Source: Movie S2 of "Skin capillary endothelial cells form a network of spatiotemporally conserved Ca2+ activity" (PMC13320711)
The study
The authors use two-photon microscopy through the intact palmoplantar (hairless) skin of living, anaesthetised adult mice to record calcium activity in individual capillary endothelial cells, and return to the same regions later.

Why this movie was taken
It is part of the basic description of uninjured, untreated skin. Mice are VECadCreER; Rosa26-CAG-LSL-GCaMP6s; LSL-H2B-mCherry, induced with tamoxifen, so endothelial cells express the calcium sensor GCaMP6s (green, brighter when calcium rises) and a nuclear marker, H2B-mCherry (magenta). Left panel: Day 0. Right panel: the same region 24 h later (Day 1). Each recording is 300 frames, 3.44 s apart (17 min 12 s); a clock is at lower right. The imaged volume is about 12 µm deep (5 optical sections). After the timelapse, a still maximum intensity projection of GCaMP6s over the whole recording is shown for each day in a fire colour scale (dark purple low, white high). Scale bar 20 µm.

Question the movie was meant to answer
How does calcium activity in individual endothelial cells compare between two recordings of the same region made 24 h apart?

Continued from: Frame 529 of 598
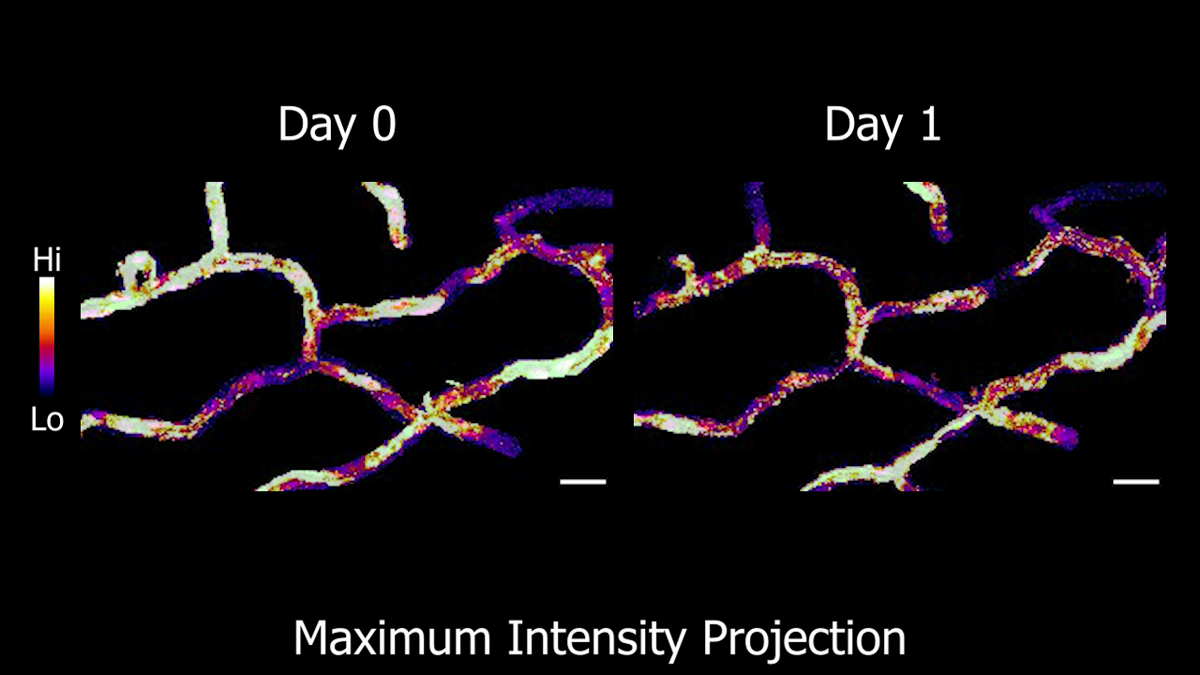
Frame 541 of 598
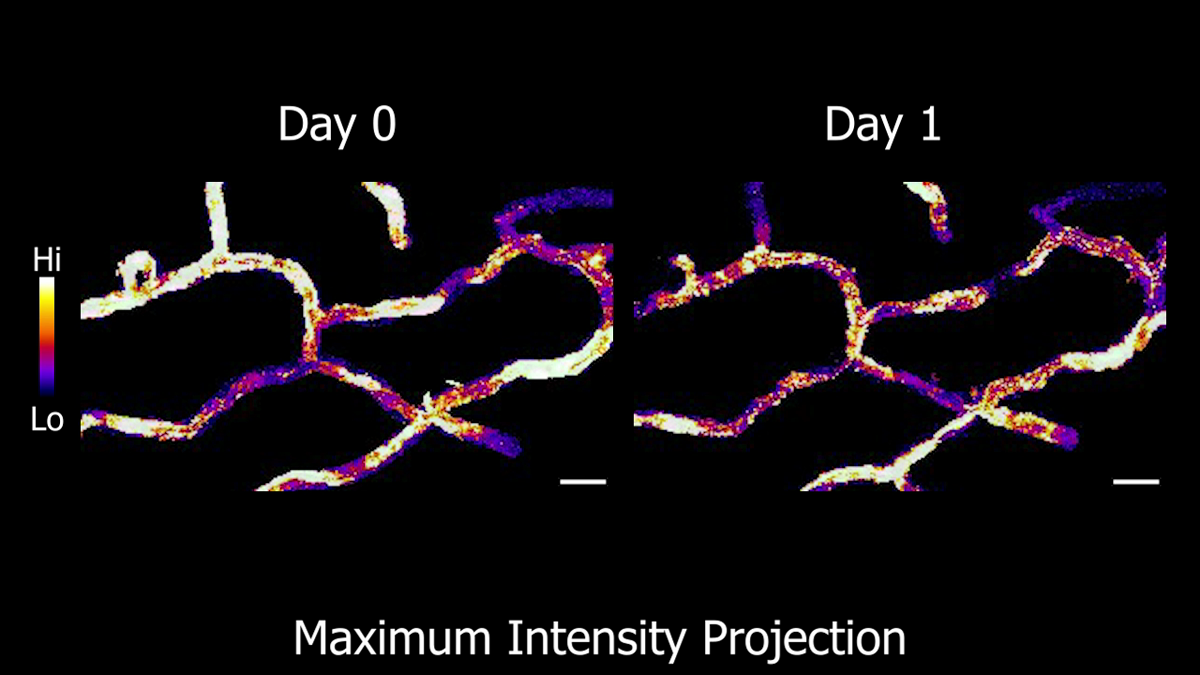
The endothelial cells show no new activity. The last live image has now almost completely faded out, and the curved segment still reads at the top of the scale on both days, so its high peak calcium belongs to the recordings themselves and not to the overlay. This supports overnight persistence there, although cells at the top of the scale cannot be ranked, and high sensor expression could contribute.

On Day 1, a patch of intermediate wall interrupts that segment between the large high region and a high strip farther up the curve. This fits what the recording showed: a patch that stayed high and a separate neighbour that pulsed repeatedly, probably different cells or cell compartments.

In the upper-border fragment, cells reached high peaks along nearly the whole length on Day 0, but mainly at the upper end on Day 1. Its lower nuclei were faint on Day 1, so that part was probably near the edge of the imaged depth; it still lit at 16:13, so its cells can respond.

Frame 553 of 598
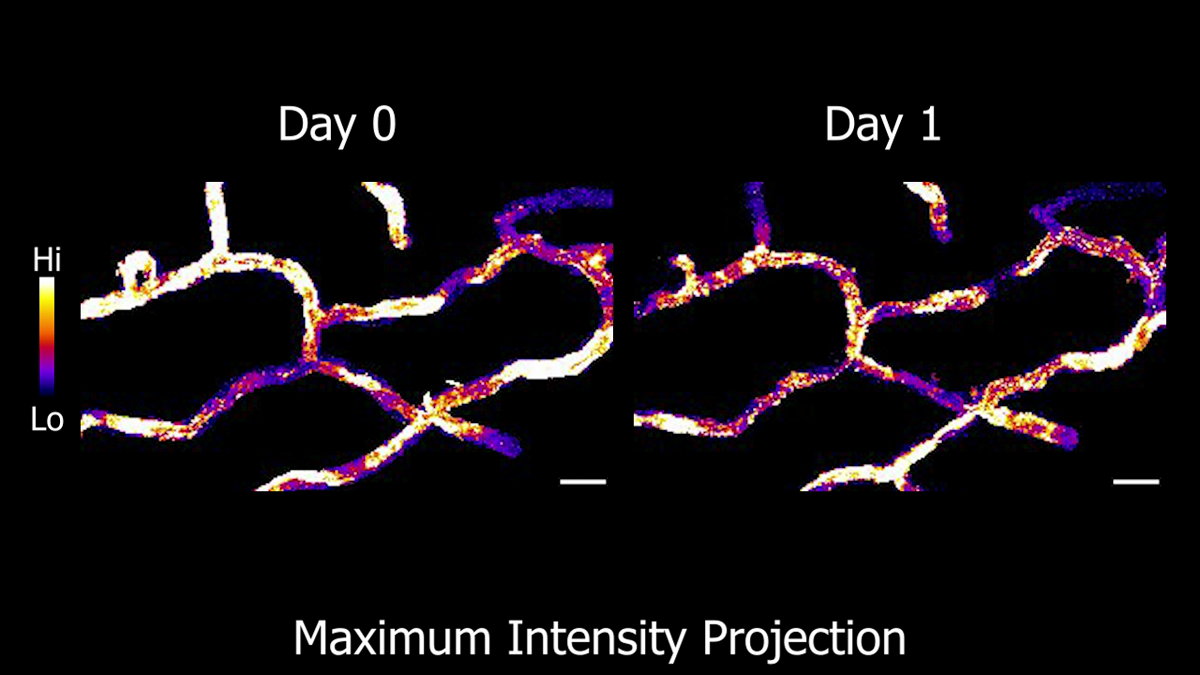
The endothelial cells show no new activity, and with the live overlay gone the finished projection can be compared directly. Day-to-day changes run in opposite directions in nearby wall. Cells in the lower part of the short connecting segment reached only low to intermediate peaks on Day 0 but high ones on Day 1, after firing repeatedly, and wall at the lower fork also gained. The vessel from the connecting segment toward the crossing lost peak calcium, but its Day 0 level rests on one event. A uniform change in sensor level or imaging brightness would not produce this pattern, and nuclei around the connecting segment are equally sharp on both days, so some cells probably changed their activity locally. The low Day 1 side branch and loop do not count, because their nuclei had almost left the imaged depth.

In the middle branch, the high stretch lies in the same place on both days, though more patchily on Day 1. This supports partial persistence: some sites keep their strong responses overnight while their neighbours change. Peak height alone cannot show whether firing frequency persists too.

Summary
Capillary endothelial cells form the vessel walls edge to edge, and GCaMP6s shows their calcium rising mostly cell by cell. In endothelium generally, such signals come from IP3-driven ER release and calcium entry; in intact arteries, spontaneous release stayed within single cells despite gap-junction coupling (PMC4836367). On both days, cells fired repeatedly from 0:00 to 17:05 with almost no correlation between sites and no wave crossing the plexus. Some rises ended within about 10 s, such as the Day 0 bend at 10:08–10:15. Others lasted longer: the Day 0 small loop stayed up for 30–60 s or more and rose again about every 1.5–2.5 minutes, and a short process at the Day 0 crossing stayed high for about four minutes (10:10–14:10). Neighbours sometimes fired in order within seconds, as from the bend to the connecting segment at 1:39–1:46 and in the upper-border fragment at 9:13–9:31 (both Day 0), but recruitment varied between events. The curved segment stayed high throughout on both days, and on Day 1 a site beside it pulsed about 20 times. Once the clock stopped, the projection displayed peak calcium already recorded.

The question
The movie answers partly: activity is similar in kind on both days and partly preserved by site. Across the sites followed, the share of time spent active on Day 0 predicts that on Day 1 about as well (rank correlation about 0.6) as the first half of Day 0 predicts its second half. The curved segment is active on both days (frames 1, 115, 349), the lower-left end, lower-border stretch and part of the middle branch reach high peaks on both (frame 553), and the upper-right vessel stays low on both. Some sites with equally visible nuclei differ: the lower connecting segment and the middle of the lower-left vessel are more active on Day 1. The weaker Day 1 side branch, small loop and lower upper-border fragment cannot be judged, because their nuclei are faint or missing and so probably at the edge of the imaged depth; the outer stub has the reverse problem on Day 0. Cell borders are unmarked, and the projection shows neither frequency nor duration. Cell-by-cell persistence needs event traces from tracked cells across several regions.

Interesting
1. Cells in the curved segment hold high calcium while their neighbours flicker. This could reflect a lasting local input, such as flow or a perivascular contact, weak coupling to neighbours, or high sensor expression. The signal rose by about a fifth over Day 0 and fell by about a third over Day 1, so it is probably not expression alone, though focus drift is possible. I am confident of the high signal, but not of its cause. Tests: a calcium-insensitive reference fluorophore, blood-flow line scans and pericyte labelling.

2. Adjoining cells fire together only sometimes. The Day 0 upper-border fragment lit over three nuclei at 9:20 but only in part around 12:23. Coupling may be conditional, or a shared stimulus may vary in reach. In a companion recording from the same paper, about a third of the vessel wall in a connexin 43 knockout stays high throughout, against almost none in its control, so this connexin affects how long calcium stays up; that comparison is one region each. I am moderately sure that recruitment varies and unsure of the mechanism. Tests: faster imaging with membrane-labelled cells, and event-by-event spread in the knockout.

3. Overnight changes run in opposite directions in nearby wall: the lower connecting segment gains activity, while the vessel from it toward the crossing loses peak calcium. The gain rests on repeated firing; the loss rests on one Day 0 event (2:41–2:52) and could be chance. Cells may retune their responsiveness locally. I am moderately sure of the gain, less so of the loss. Tests: deeper stacks, and repeat recordings over hours and days to separate change from sampling variation.

